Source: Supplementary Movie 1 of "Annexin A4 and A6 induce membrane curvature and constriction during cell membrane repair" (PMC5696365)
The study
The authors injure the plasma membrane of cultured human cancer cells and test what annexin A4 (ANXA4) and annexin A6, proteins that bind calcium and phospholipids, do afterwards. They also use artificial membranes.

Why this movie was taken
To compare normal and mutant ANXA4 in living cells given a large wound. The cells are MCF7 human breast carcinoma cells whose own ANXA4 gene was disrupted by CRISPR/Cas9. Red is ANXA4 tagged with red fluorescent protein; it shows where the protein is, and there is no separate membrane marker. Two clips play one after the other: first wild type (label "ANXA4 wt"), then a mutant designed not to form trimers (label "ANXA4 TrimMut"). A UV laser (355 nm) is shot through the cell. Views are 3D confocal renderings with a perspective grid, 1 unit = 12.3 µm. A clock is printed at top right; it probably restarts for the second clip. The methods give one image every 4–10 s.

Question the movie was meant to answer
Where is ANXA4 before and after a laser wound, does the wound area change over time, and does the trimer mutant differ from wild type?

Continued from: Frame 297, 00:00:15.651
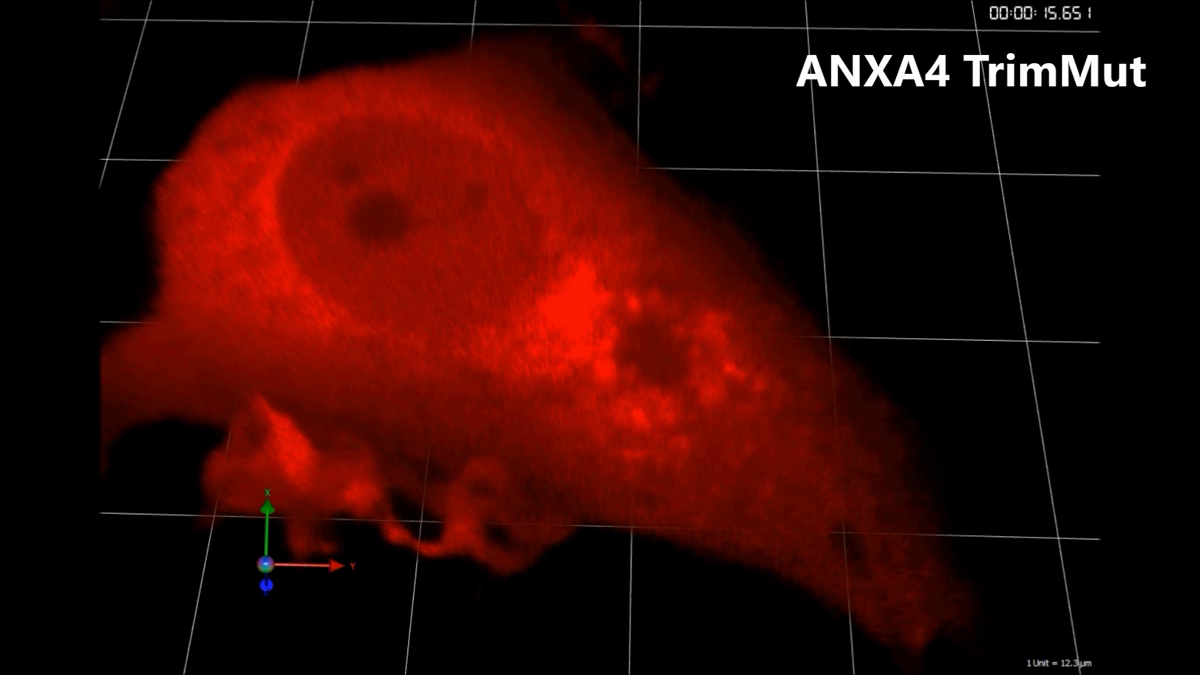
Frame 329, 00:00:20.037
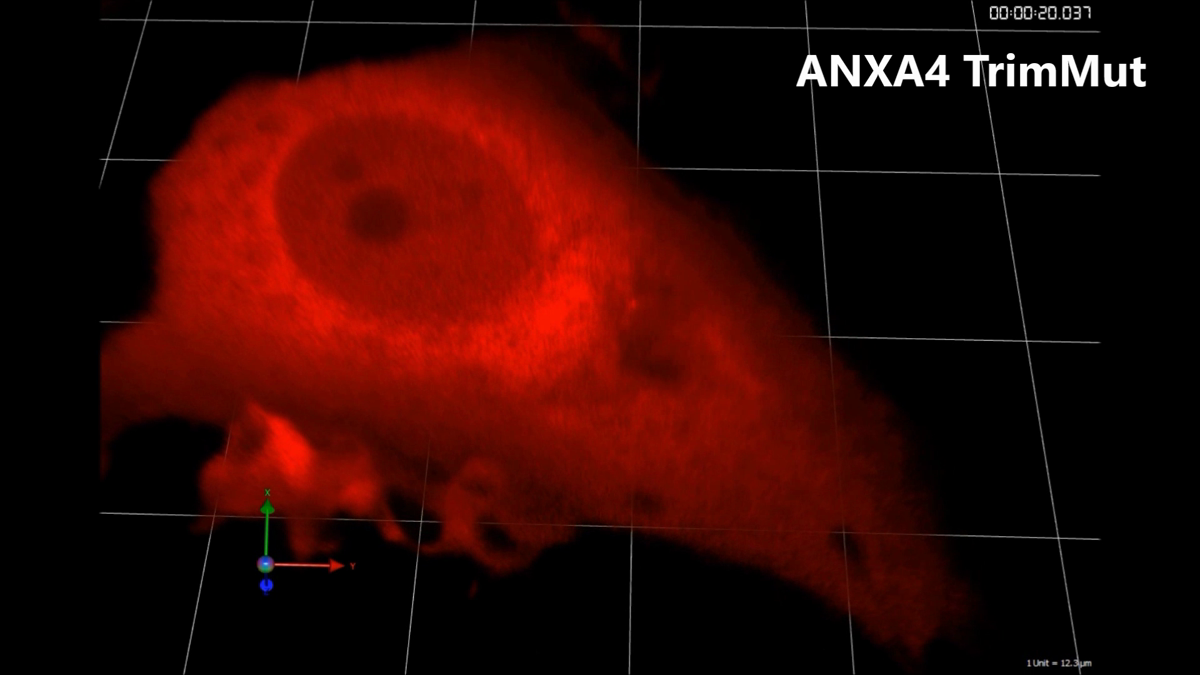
The trimer mutant comes off the wound while the gap is still there. Most of this happens by 17.9 s: the clumps around the gap dissolve into even signal, leaving one small punctum, and the dense patch becomes a smooth zone hugging the nucleus, much like thick uninjured cytoplasm. The void near the lower margin, hidden since injury, is visible again at its old place and without a rim, as if ANXA4 had left its surface too. ANXA4 has probably unbound as calcium fell, which would suggest that the membrane is resealing even though the gap remains. Alternatively, without a trimer lattice the mutant may let go while calcium is still raised.

The gap does not constrict inside an ANXA4 ring as in wild type. It loses its bright border and its outline flattens toward a slit about 4 µm long by 20.0 s, but its core grows darker, so there is no sign yet of cytoplasm refilling it. This supports the reversed order suggested earlier: release before closure. It fits trimers holding and shaping the edge, but one cell cannot establish that. The nuclear outline sharpens, so a small depth shift may exaggerate the loss.

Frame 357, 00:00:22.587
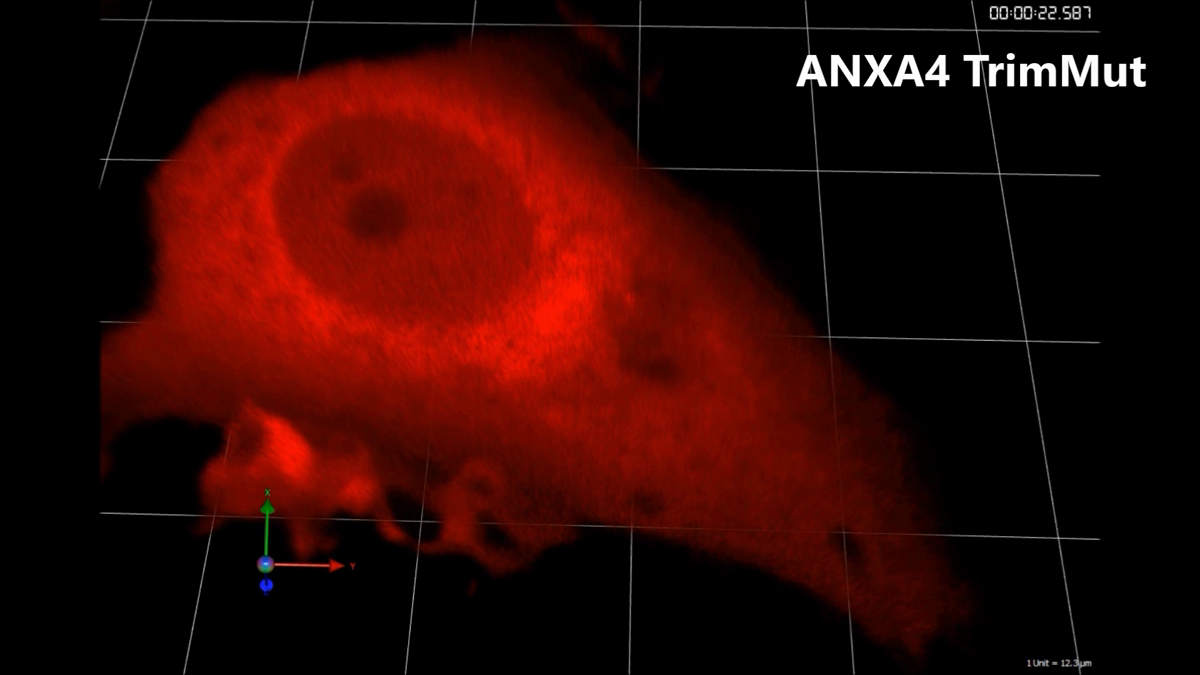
The trimer mutant stays off the wound edge, and closure seems to have stalled. The slit-like hollow keeps its place, its darkness and its length of about 4 µm over these 2.6 s, while the faint brighter streak on its far side evens out. The small punctum beside it dims only slightly, so a little mutant ANXA4 probably remains on a local membrane or vesicle cluster. No ANXA4 rim re-forms, so the mutant is not visibly holding or drawing in an edge here.

A tear still admitting much calcium should keep the mutant bound if its lipid binding is normal. The membrane may therefore have resealed, leaving a cytoplasm-poor pocket, or calcium entry may persist while monomers hold on too weakly. ANXA4 signal alone cannot decide.

Slower repair is not yet shown: this gap has been seen for about 9.5 s, and the wild-type gap took about 10 s to fill after first being seen. The nucleus stays dim and its nucleoli stay put, so resting distribution has not fully returned and a large depth shift is unlikely.

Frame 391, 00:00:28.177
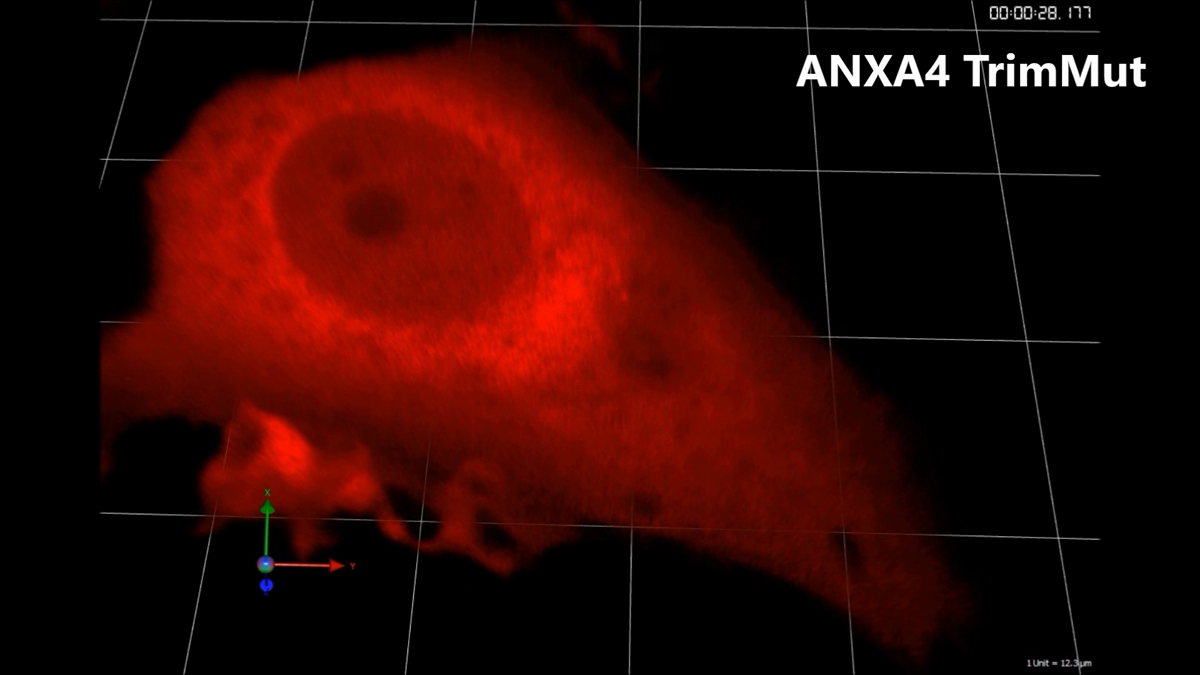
The trimer-mutant wound site changes slowly now: the hollow persists and only becomes somewhat smaller and softer-edged by 28.2 s, without an ANXA4 rim or visible inward constriction. This fits cytoplasm gradually refilling a pocket, although a slight depth shift could soften it too. The small punctum beside it persists, so a trace of mutant ANXA4 probably stays membrane-bound.

The hollow has now been seen for about 15 s, longer than the wild-type gap took to fill, which leans toward slower closure. Yet hidden onsets make this wound roughly 15–26 s old, while the wild-type wound closed at roughly 10–35 s old, so slower repair remains unproven. The mutant's gap was also somewhat wider when first seen (about 4 µm against 3 µm), and a wider gap may take longer to fill by itself.

The nucleus stays dim while the cytoplasm looks nearly resting. A tagged protein of roughly 60 kDa probably crosses nuclear pores slowly, so nuclear recovery could lag well behind unbinding.

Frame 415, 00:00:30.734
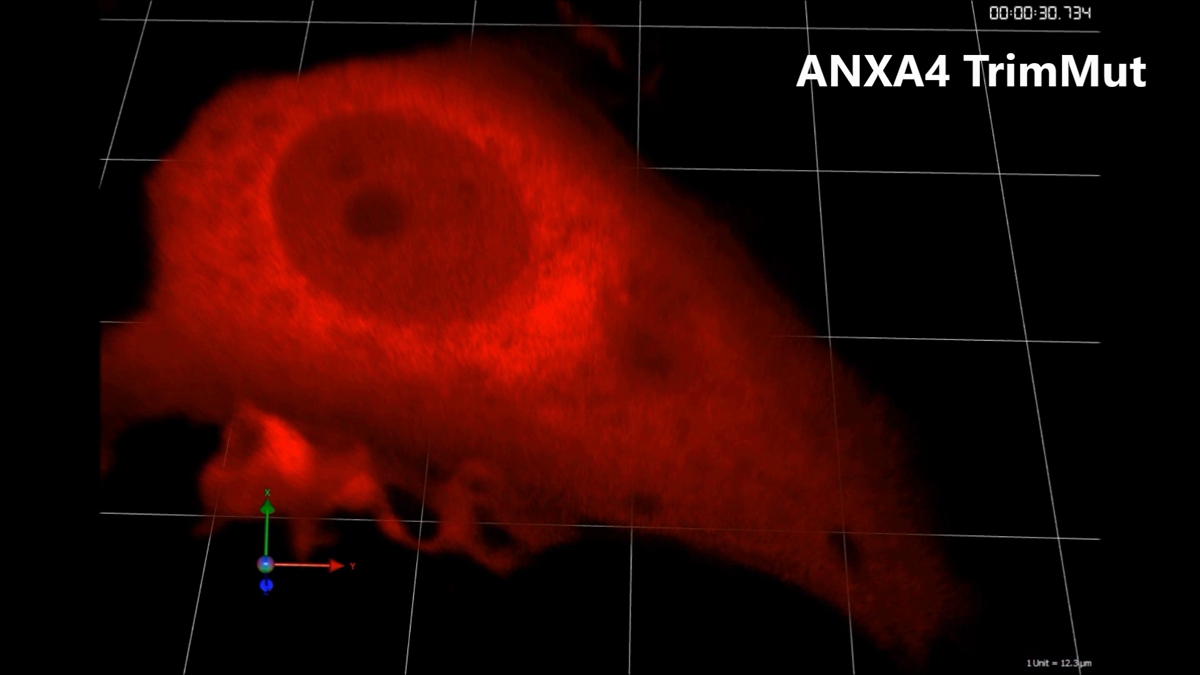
The trimer-mutant cell continues to change very slowly at the wound. Over these 2.6 s the hollow beside the bright perinuclear zone becomes slightly shallower, a step no larger than flicker by itself but in the same direction as the previous one, and it does so without constricting. The small punctum at its edge remains a weak trace. No new clumps or rim form, so nothing points to a fresh calcium surge or a reopened tear, provided the mutant still binds lipid normally.

The hollow's persistence is informative. A soluble protein of this size should diffuse across a few micrometres of cytoplasm within seconds, so bleaching or local depletion alone would probably have evened out by now. More likely, the cell is thinner or indented here, or tightly packed vesicles exclude the protein, and any of these could relax slowly. Such a dent could lie beneath already resealed membrane, so the hollow cannot be equated with an open wound. The nucleus remains dim, so recovery is still incomplete.

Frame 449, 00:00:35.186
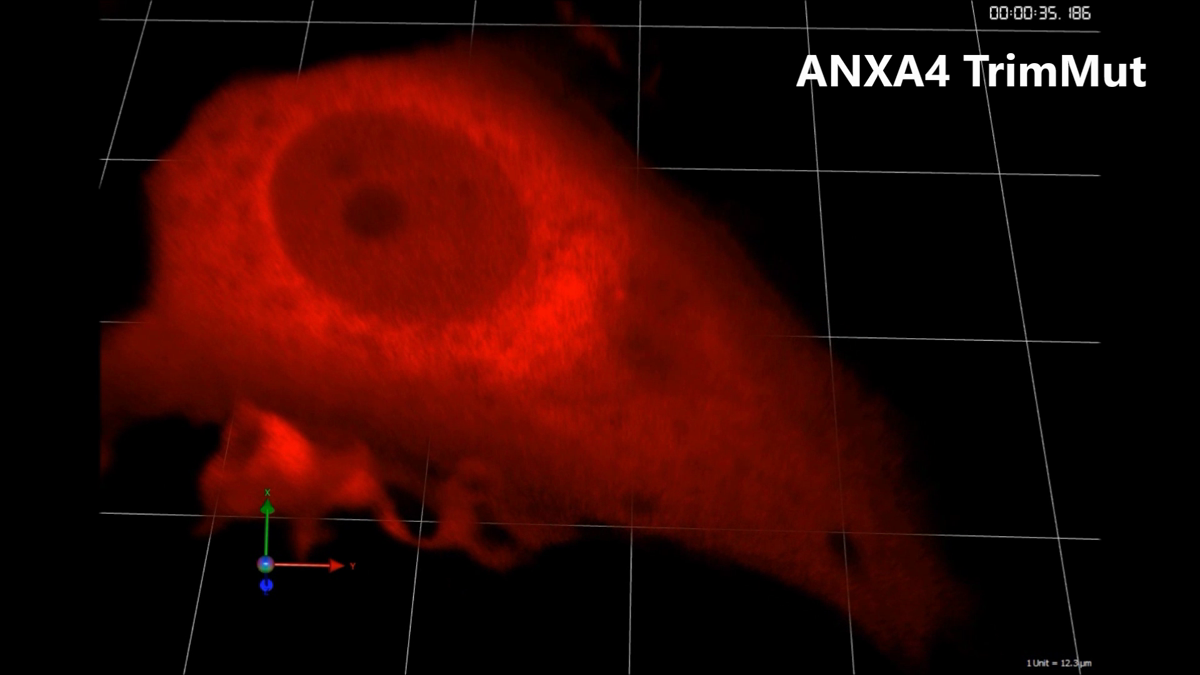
The trimer-mutant cell is slowly refilling the hollow at the wound site. The dark core becomes shallower in both steps, by 32.9 s and again by 35.2 s, and the darkest area shrinks by nearly a third, so it is harder to tell from the surrounding cytoplasm. Each step is small, but they add to the earlier softening. No ANXA4 rim moves inward, so gradual return of cytoplasm, or slow flattening of a dent, fits better than constriction of a coated edge. A small depth shift could contribute.

The small punctum at the perinuclear edge persists, so a little mutant ANXA4 probably remains on a local membrane or vesicle cluster. No new clumps appear around it, which gives no sign of renewed calcium entry. The nucleus stays dim, so recovery is incomplete.

The hollow has now been visible for about 22 s, making the wound roughly 22–33 s old. That still overlaps the possible age at wild-type closure, so slower repair is suggested but unproven.

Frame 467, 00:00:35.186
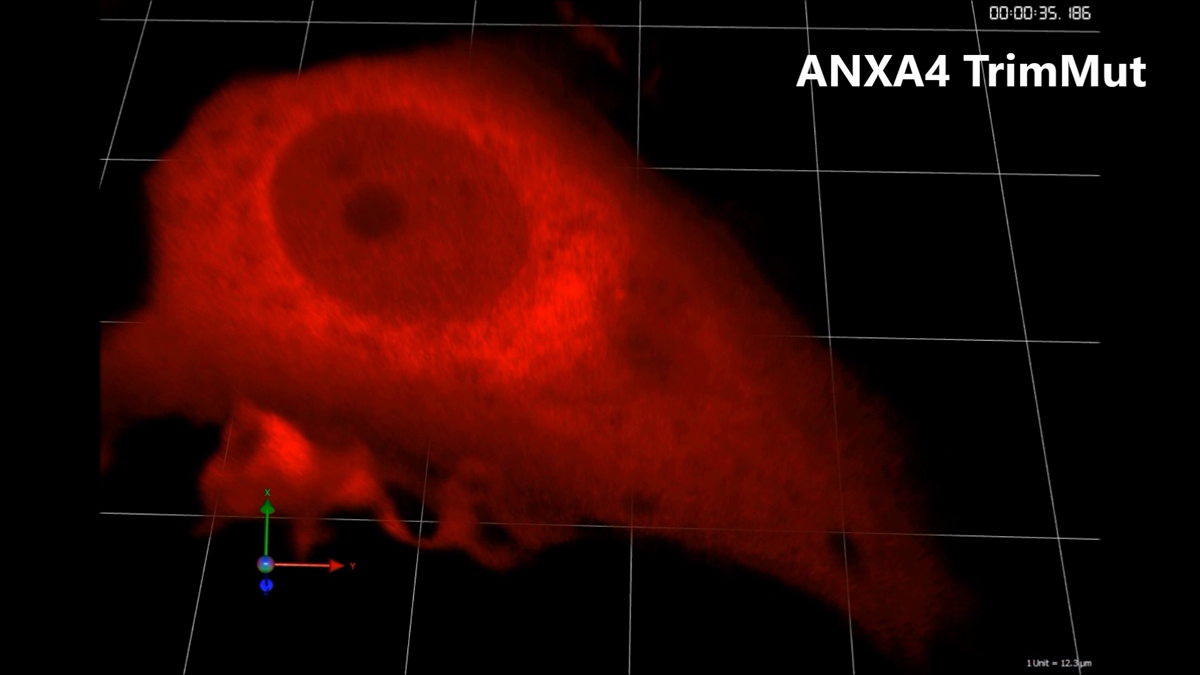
No biological time passes here: the clock stays at 35.2 s and the trimer-mutant cell is the same held image, so the hollow's slow refilling gains no further support. This is the last state seen of this cell so far. Its mutant ANXA4 is mostly diffuse again, with a bright zone hugging the nucleus, one weak punctum beside it, a shallow remnant of the wound hollow and a nucleus still dim.

Taken together, both proteins start diffuse and both gather at the wound, so trimer formation is not needed for recruitment. They differ afterwards: wild-type ANXA4 stayed in a rim that moved inward as the gap closed, whereas the mutant left while the gap remained, and the gap then faded without a constricting rim. This fits trimers stabilizing ANXA4 on the torn edge and helping to shape it. One cell of each kind, unseen laser times and no membrane or calcium marker leave slower or failed resealing unproven.

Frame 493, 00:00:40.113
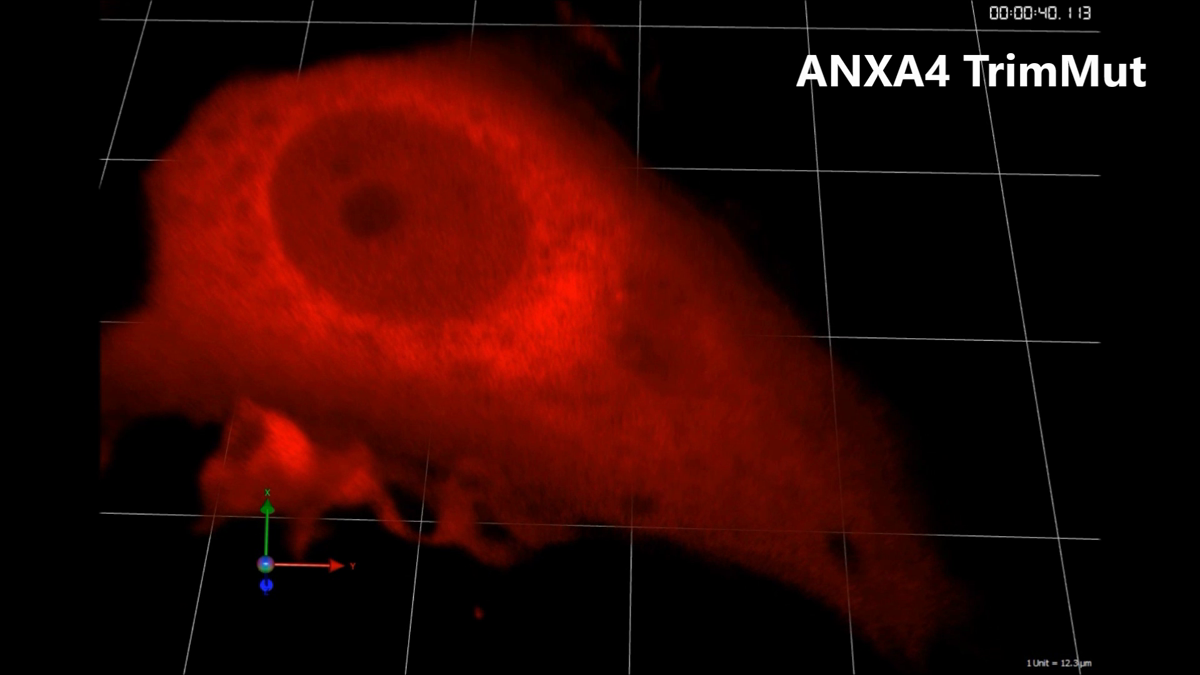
The trimer-mutant cell keeps refilling the hollow at the wound site, though more slowly. A faint dark core remains beside the bright perinuclear zone at 37.6 and 40.1 s, and its darkest point hardly brightens, but the dim area around it shrinks further, so the cytoplasm is still evening out. With no ANXA4 rim or inward movement, a thin or dented region under an already resealed membrane, flattening gradually, remains plausible, but a small opening cannot be excluded.

The punctum at the perinuclear edge varies only within its earlier fluctuation, so a trace of mutant probably stays bound to local membrane. No new clumps form, which gives no hint of renewed calcium entry. The nucleus stays dim, consistent with slow re-entry of the tagged protein.

The wound is now roughly 27–38 s old, still overlapping the possible age at wild-type closure (10–35 s), so slower repair looks likelier but remains unproven.

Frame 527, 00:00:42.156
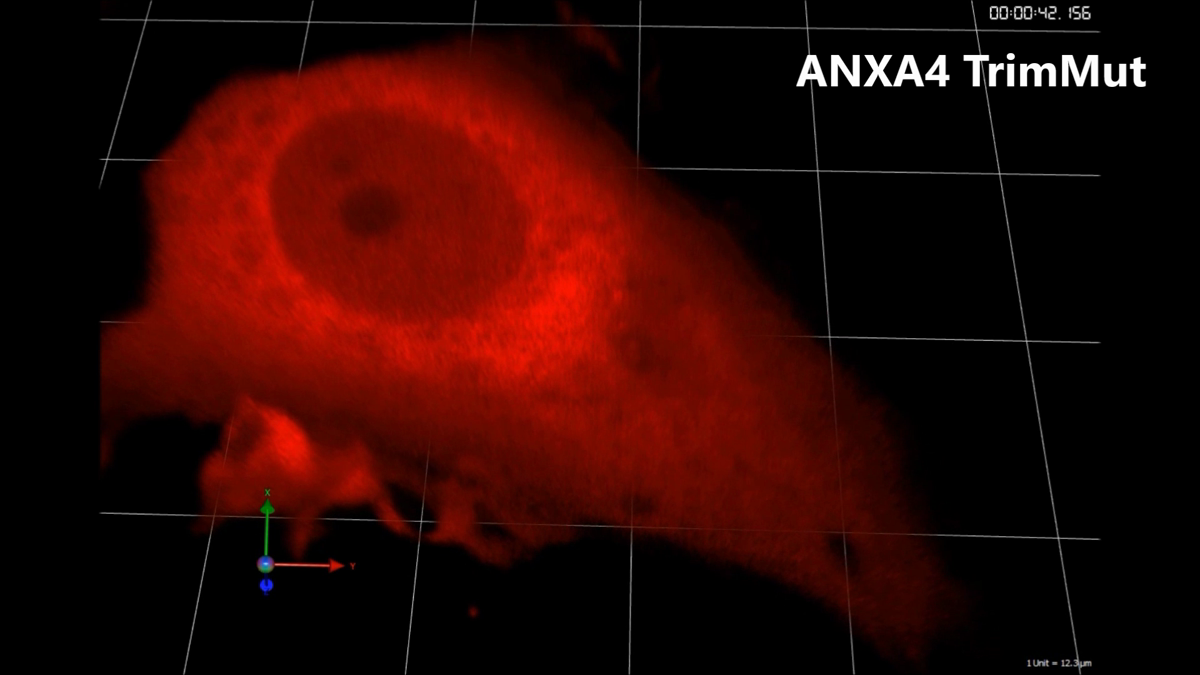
The trimer-mutant cell does not visibly change over these 2 s, so the slow refilling at the wound pauses or is too small to see. The faint hollow beside the bright perinuclear zone keeps its position and depth within flicker, and mutant ANXA4 forms no rim around it and gathers into no new clumps. If the mutant's lipid binding is intact, this argues against a large ongoing calcium influx. The membrane has then probably resealed over a thin or dented region, though a small opening or weakly held monomers cannot be ruled out.

The punctum at the hollow's perinuclear edge stays faint, within its earlier fluctuation, so at most a trace of mutant remains bound there. The nucleus is still dim, as expected if the tagged protein re-enters slowly.

The hollow has now persisted for about 29 s, against about 10 s for the visible wild-type gap. The wound is roughly 29–40 s old, so its age still just overlaps the latest possible wild-type closure.

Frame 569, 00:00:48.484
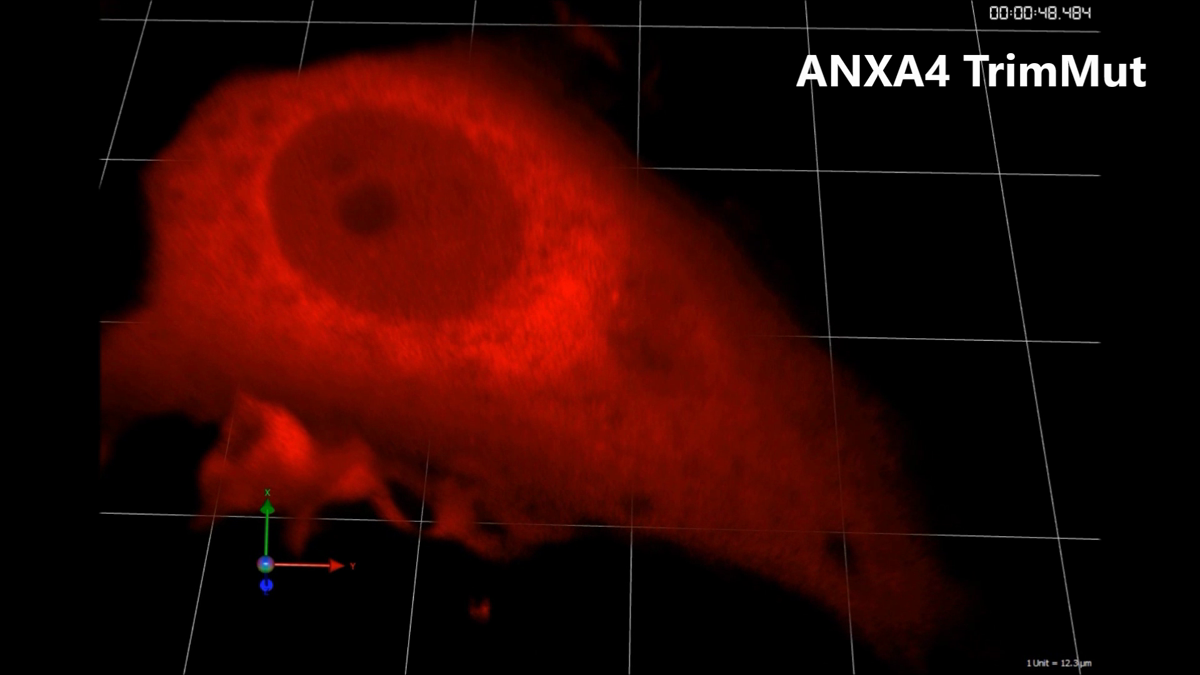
The trimer-mutant cell stays near steady state, and the hollow at the wound site does not change beyond flicker: a faint dim area with a slightly darker core remains from 44.6 to 48.5 s. No ANXA4 rim moves inward, so there is still no constriction, and whatever keeps the protein out here, perhaps a dent or packed vesicles, relaxes too slowly to show in four seconds. The punctum at its perinuclear edge persists, so a trace of mutant probably remains membrane-bound. No new clumps signal calcium entry, and the nucleus stays dim.

The wound is now roughly 35–46 s old, just past the oldest possible age at wild-type closure (about 35 s). If the hollow is the counterpart of the wild-type gap, this cell has refilled more slowly. That still does not show slower membrane sealing, and it is one cell of each kind.

A small ANXA4-bearing body outside the cell enlarges gradually, perhaps a shed fragment or the tip of a protrusion entering view; nothing links it to the wound.

